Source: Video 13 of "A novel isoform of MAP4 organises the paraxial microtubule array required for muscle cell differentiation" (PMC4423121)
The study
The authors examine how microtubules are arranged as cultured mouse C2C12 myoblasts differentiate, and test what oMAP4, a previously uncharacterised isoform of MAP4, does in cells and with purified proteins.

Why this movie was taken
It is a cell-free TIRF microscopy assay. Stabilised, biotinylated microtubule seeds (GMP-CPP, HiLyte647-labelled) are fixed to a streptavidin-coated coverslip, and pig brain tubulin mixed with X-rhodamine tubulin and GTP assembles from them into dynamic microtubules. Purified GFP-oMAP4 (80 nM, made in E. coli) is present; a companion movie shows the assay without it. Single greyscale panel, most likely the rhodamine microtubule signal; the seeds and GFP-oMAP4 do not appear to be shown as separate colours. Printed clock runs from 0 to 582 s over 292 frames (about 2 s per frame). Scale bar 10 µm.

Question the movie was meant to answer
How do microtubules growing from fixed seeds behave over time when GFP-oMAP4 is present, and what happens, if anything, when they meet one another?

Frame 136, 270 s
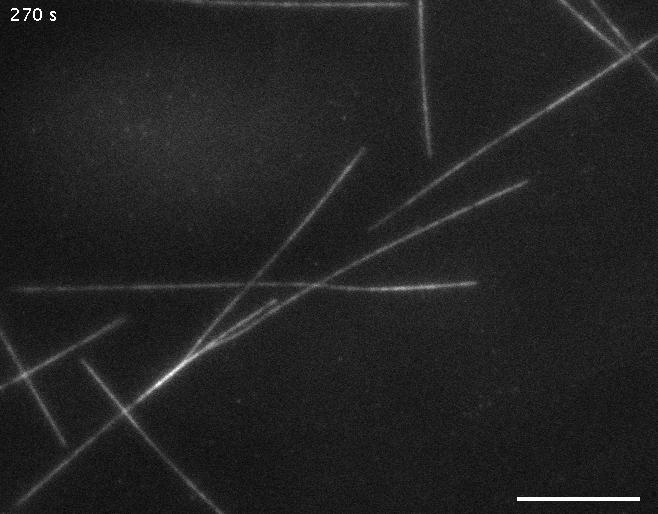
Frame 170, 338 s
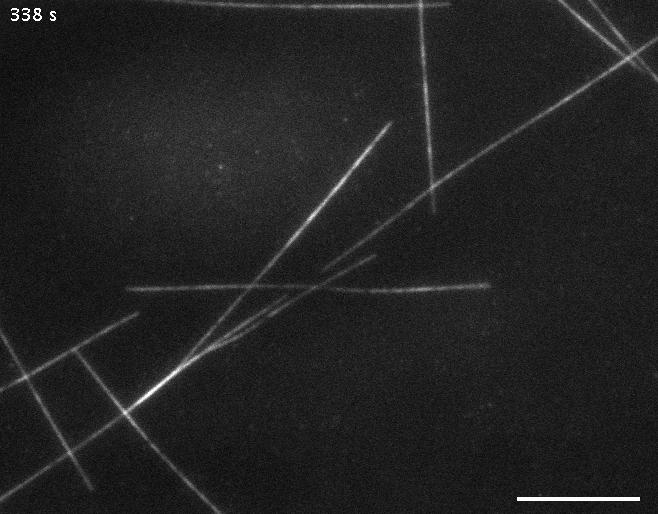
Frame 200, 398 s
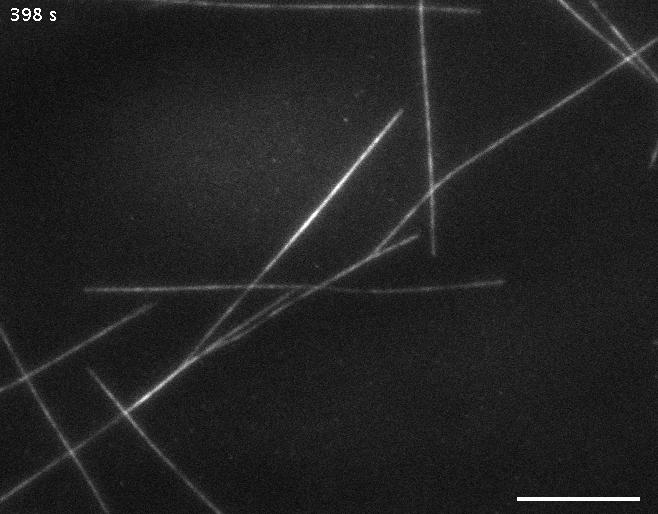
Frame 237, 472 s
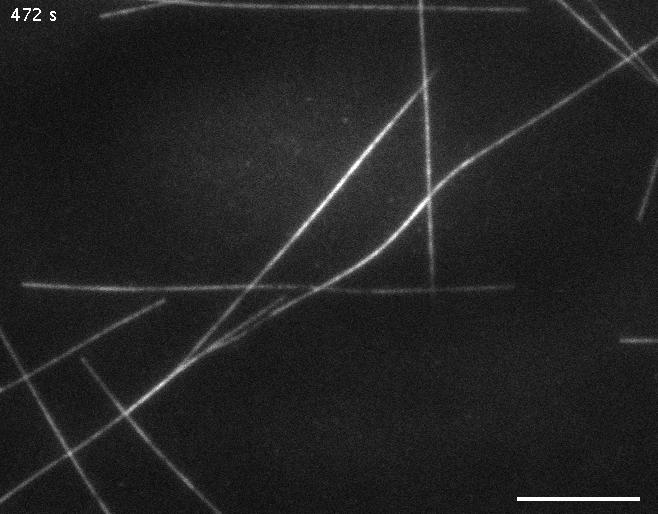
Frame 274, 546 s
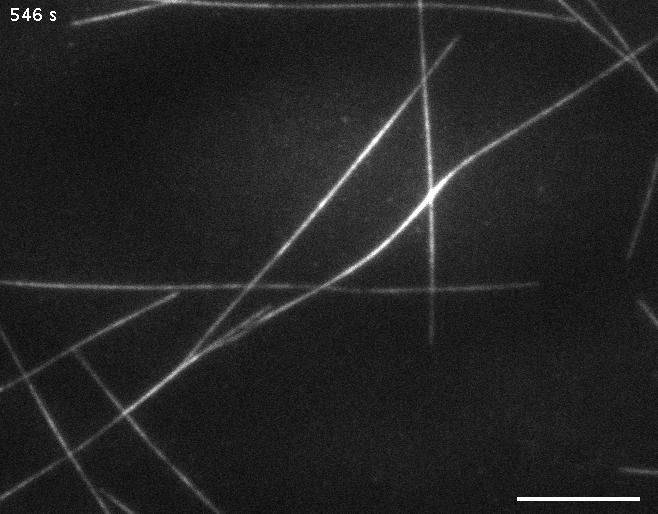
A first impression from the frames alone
Zippering is stepwise: first contact, delay, fast closure, pause, then capture of the last free tip into a lasting S-bend. Seen: the pair is still split at 382 s, forked at 398 s and one smooth S at 414 s. The notes time contact at about 380 s, closure over about 5 µm at 390-398 s, a pause, and full closure at 402-406 s. Known: microtubules are stiff, so bent polymers store elastic energy. Inference: a threshold overlap or number of cross-links may be needed before adhesion beats stiffness, and the fork may pause where bending cost balances adhesion. The held curvature gives a lower bound on adhesion energy per length. Alternative: thermal fluctuation sets the delay and the bonds only lock it in.

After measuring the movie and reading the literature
One microtubule pair zips, creeps, then snaps
In one of the two zippering events measured in this movie with the muscle protein oMAP4, two stiff microtubules about 1 µm apart closed together in about 14 seconds, as a fast closure, a slow creep and a jump of the last free end within one frame, leaving a bend that lasted to the end of the movie.

What could not be tested comes first. The movie shows one channel, so oMAP4 at the fork, surface attachments and seeds are unseen, and there is no second oMAP4 movie of this kind. The sequence below occurred in 1 of 2 zippering events measured here; the other, lower left, shifted slowly over some 200 s without a snap.

What is seen: two microtubules growing towards each other first passed without joining. From 358 to 390 s they lay side by side, 1.0-1.5 µm apart in the measured stretch, converging at about 8°, with the gap steady to 0.02-0.035 µm. No contact is visible at 380 s, so the first reader's delay after contact is better read as time before encounter. Contact at the upper tip is partly hidden by other filaments and could be slightly earlier.

Closure then came at three speeds. Between 390 and 394 s the gap 3.2 µm along fell from 1.14 to 0 µm. From 396 to 402 s the fork seemed nearly still, but the gap between the arms kept narrowing at about 0.065 µm/s at four positions, so the pause is a creep. Up to then only the upper filament had moved. Between 402 and 404 s the end of the diagonal left its line and jumped about 1 µm to meet it. The S-bend lasted to the end, its peak curvature easing from 0.069 to 0.056 /µm.

Before its jump the diagonal's end moved only 0.012 µm, against 0.10-0.15 µm for two other free ends. This suggests that it was held, perhaps by the glass, though one other microtubule was also very still.

What is inferred: oMAP4 adhesion bends the freer filament on to the held one, and the held end finally lets go. An earlier idea of mine, that zipping slows because the arm angle rises, does not survive: the angle was flat at 18-21° from 394 s. Stored energy, about 16-80 kT for textbook stiffness, gives only a weak bound on adhesion.

The single control pair measured without oMAP4 kept its 0.2-0.7 µm gap for about four minutes, which agrees with a need for oMAP4 but cannot prove it.

The paper shows this pair before and after in Figure 6C and discusses bending against rigidity; Figure 6-figure supplement 1 plots lengths only. The nearest other paper opened, PMC6533735, describes motor-driven search then alignment. What is left as new is the time course of one event.

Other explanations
1. Surface hold and release sets the slow phase and the snap. For: end fluctuation about ten times smaller than two other free ends, then a 1 µm jump in one frame. Against: attachments unseen; the steep microtubule near its tip is also very still (0.004 µm), so stillness is not unique. 0.6 as contributor, compatible with the main reading.
2. Pure elastic snap of the fork with no surface hold. For: sudden last step after creep. Against: the still end and the flat arm angle. 0.2.
3. Threshold number of cross-links after contact (first reader). For: sudden onset. Against: no contact visible during the supposed delay; gap steady until 390 s. Tip contact partly hidden. 0.15.
4. Thermal excursion starts contact and bonds lock it. For: closure began before the lines met by straight growth. Against: excursions along the pair were only 0.013-0.035 µm, against 1 µm of closure. 0.3 for first contact at the tip, low for the whole closure.
5. Release from the third short microtubule beside the upper tip. For: they lie close. Against: not resolvable. 0.15.
6. Artefact (drift, focus, repeated frames, chance overlap). Against: checks. Below 0.02.

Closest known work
Nearest: PMC4423121 (source, opened). Same event and final S-bend (Figure 6C), bending against rigidity discussed. Left as new: the time course, which filament yields when, and the still end before the jump.
PMC6533735 (opened): fission yeast, minutes-long search then seconds-long alignment into antiparallel bundles. Same: search then fast alignment. Differs: motors, pivoting rods, cells; their model found passive cross-linkers did not align on relevant time scales. Here alignment with a non-motor protein took seconds, at a shallow angle and with bending, so this is a contrast and not a refutation.
PMC5478281 (opened): axon zippers, fork force balance and adhesion estimate. Differs: axons under tension, bending neglected, 0.3-2 µm/min.
PMC12136475 (abstract opening only): motor networks zip V-shaped cracks below a critical angle; network scale.
PMC3578873 (opened by keyword): MAP65 bundles; passages found do not give zippering kinetics. PMC3283812, on contact-angle-dependent MAP65-1 bundling, could not be opened.

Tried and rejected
First two-line fit returned nothing; replaced by a grid fit and later a subpixel fit. Clamped-fork fit unstable (failed at 396 s), so no peel-based adhesion value is claimed. My first account, slowing because the arm angle rose, is withdrawn: the angle was flat from 394 s. Summed brightness gave no clean one-versus-two test. Tip tracking across the horizontal and third short microtubules was unusable. The first vertical-tip trace at the lowest row was contaminated before growth and was redone on frames after the tip had arrived. Lower-left corner at late times showed crossings without an obvious further zippering in the frames viewed. The control's far half includes other filaments and was ignored.

